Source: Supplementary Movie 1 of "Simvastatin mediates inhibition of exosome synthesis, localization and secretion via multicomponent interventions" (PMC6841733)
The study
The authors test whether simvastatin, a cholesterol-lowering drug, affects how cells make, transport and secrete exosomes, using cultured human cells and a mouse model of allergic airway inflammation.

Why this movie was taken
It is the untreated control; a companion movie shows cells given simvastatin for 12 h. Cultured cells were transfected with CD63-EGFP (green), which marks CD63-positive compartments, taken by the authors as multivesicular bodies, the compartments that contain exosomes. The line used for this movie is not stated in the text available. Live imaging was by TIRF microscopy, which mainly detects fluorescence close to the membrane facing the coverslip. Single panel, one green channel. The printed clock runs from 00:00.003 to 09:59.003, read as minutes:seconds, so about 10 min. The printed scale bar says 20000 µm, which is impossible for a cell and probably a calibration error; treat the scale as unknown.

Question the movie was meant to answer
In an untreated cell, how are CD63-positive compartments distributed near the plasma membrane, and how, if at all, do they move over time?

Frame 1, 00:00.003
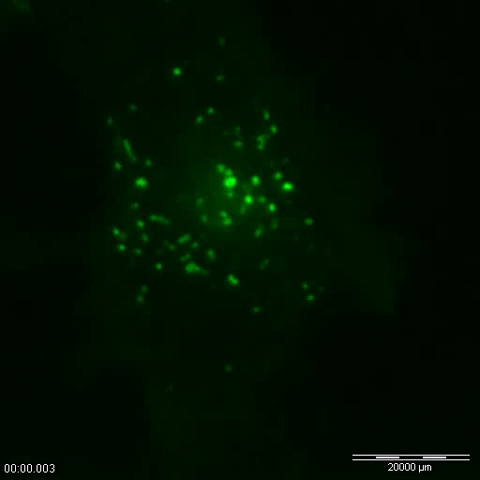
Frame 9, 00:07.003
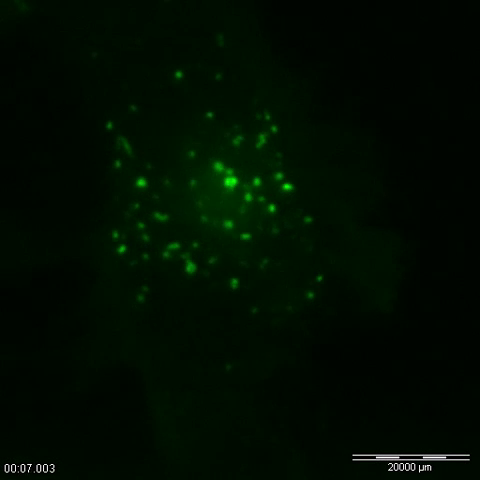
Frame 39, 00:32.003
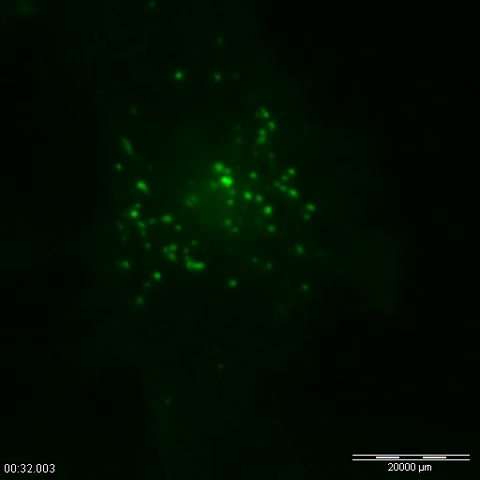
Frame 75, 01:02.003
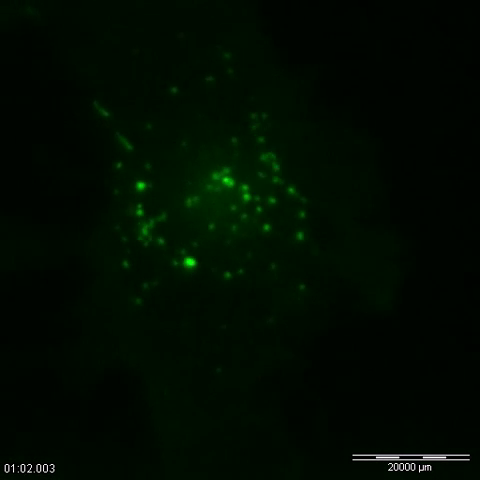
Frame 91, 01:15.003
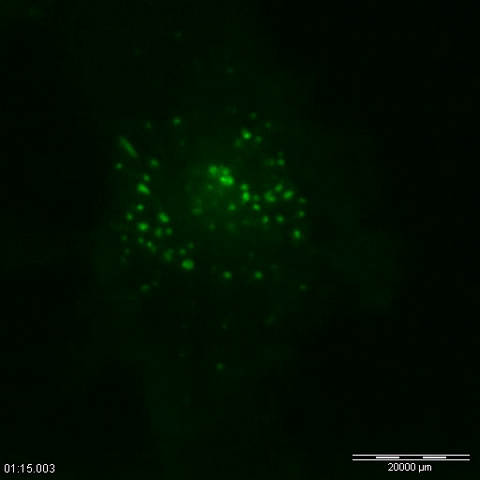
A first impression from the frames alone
Peripheral stopping sites are reused minutes apart. Seen by eye across the sheets: an upper-peripheral compartment is held at 0:00-0:34. After that site empties, another runs inward and stalls at nearly the same place by 4:34, then lingers dimly to about 5:07. At the lower right, a compartment sits at one place from 0:00 to about 1:15, and around 6:41-8:00 another is held within about one spot width of it. A third place above the core is occupied at about 8:40-8:56 and again at 9:22-9:59. The notes treat these as unrelated visits. Inference: the membrane or cortex may have fixed capture sites, such as microtubule ends, ER contacts, focal adhesions or docking patches, where successive CD63 compartments pause. Chance is the main rival, but the periphery is sparse, so repeated matches are worth testing.

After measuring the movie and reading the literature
Compartments sometimes stop where earlier ones stopped
In two filmed cells, bright compartments near the underside do sometimes rest within a pixel or two of a spot emptied minutes earlier, but this is only modestly more frequent than expected, and compartments that travel in are not measurably more likely to stop at previously used spots.

The cell shows CD63-GFP compartments that run, creep and rest near the coverslip-facing membrane. The claim is that isolated resting places are reused minutes later, as if the cortex held fixed capture sites. No cortical or microtubule marker was imaged, so such sites cannot be seen here; the one consequence I could test, preferential stopping on arrival, came out against them.

The named coincidences are real in 3 of 3 places. At the lower right one compartment fades by about 80 s and, after minutes of emptiness, another runs in and rests about 1 px away at 399 s. The upper place has occupants at 0-27, 269-284 and 569-591 s within about 4 px. Drift and debris do not explain this. But 'held' is too strong: the first lower-right compartment creeps about 12 px into place, and the upper ones slide.

Good matches picked from hundreds of rests invite coincidence, so I counted them all. In the sparse half, 53 places emptied and were reoccupied within 4 px, against about 33-37 after jittering, although the tightest jitter once reached 56. Sliding the early map over the late one leaves an excess of 1.6-2.1 times, significant in only 1 of 4 time splits here and 3 of 4 in the simvastatin cell. The test detects planted reuse of 10% of rests in 80% of trials. A modest excess is therefore likely in both cells.

How compartments arrive separates the explanations. In the control, the excess is in rests that appear in place (4 of 4 splits) and absent in those that travel in (0 of 4). Compartments that travel on to an old place do not stop there more often, in 8 of 8 splits over both cells, though less than a doubling would be missed. This fits compartments sinking from and returning to TIRF reach, which is inferred, and may include arrivals too fast for the linker. Against it, the named second visits did travel in, brightness does not mark a returning compartment, and in Movie 2 lateral arrivals are mildly enriched in 2 of 4 splits. Shared running tracks remain possible but were not established.

The paper plots no stopping places in Fig. 5 or Fig. S8. Docking and undocking of CD63 compartments is known, as are reused sites for RAB6 carriers and stalling of lysosomes at actin patches. What remains is a weak excess in one control and one treated cell.

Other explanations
1. Fixed capture sites on cortex or membrane, about 10%. For: rest-rest enrichment persists beyond 300 s (10 pairs); named lower-right second visit runs in and rests within about 1 px; Movie 2 lateral arrivals, 2 of 4 splits at p=0.045. Against: stopping not raised in 8 of 8 splits; lateral arrivals not enriched in 4 of 4 control splits; creep during residence.

2. Shared tracks alone, about 10%. For: running points enriched near rests, 1.72x main and 2.03x Movie 2. Against: main CI spans 1 (1.48, 0.76-2.70) and only 1 of 4 shift splits per movie is significant.

3. Pure chance, about 14%. For: overall shift p of 0.07-0.13 in 3 of 4 control splits. Against: in-place excess 4 of 4; Movie 2.

4. Debris or repeated frames, under 1%. Places empty fully, spots creep, visitors arrive.

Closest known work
Nearest, PMC11605659 (opened, passages): TIRF of CD63 compartments in beta cells that dock, undock or briefly visit near the membrane. Same: CD63 compartments come, reside and leave. Differs: passages read have no test of successive occupants at one place. What is left as new: only a modest statistical excess of near-coincident rests in two cells.

PMC5839777 (opened, passage): no preferential sites of CD63 compartment fusion in HeLa over 3 min; scores fusion, not rest.
PMC6605799 (opened, passages): RAB6 carriers reuse secretion hotspots near focal adhesions; other carriers.
PMC6669925 (opened, passages): dendritic lysosomes stall at actin patches, tested against shifted masks; has the marker missing here.
PMC12937800 (opened, passages): pauses of RAB6/RAB5 vesicles as motor-driven states; no reused positions in passages read.
PMC7190671 (opened, passages): CD63 fusion precedes adhesion formation.
PMC5482975 (search abstract only): pausing and microtubule spacing.

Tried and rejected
- First pair counts gave strong p values but counted split pieces of one track and used only jitter; replaced.
- My earlier explanation leaned on shared tracks; the shift test of running points and the bootstrap did not establish it, so it was demoted.
- Phase correlation on median images gave apparent shifts to 16 px from moving spots; replaced by the cell edge.
- Brightness matching was uninformative. A check gave no output and is not used.
- Shift p values are approximate: shifts overlap, the four splits share rests, and many tests were run without correction.

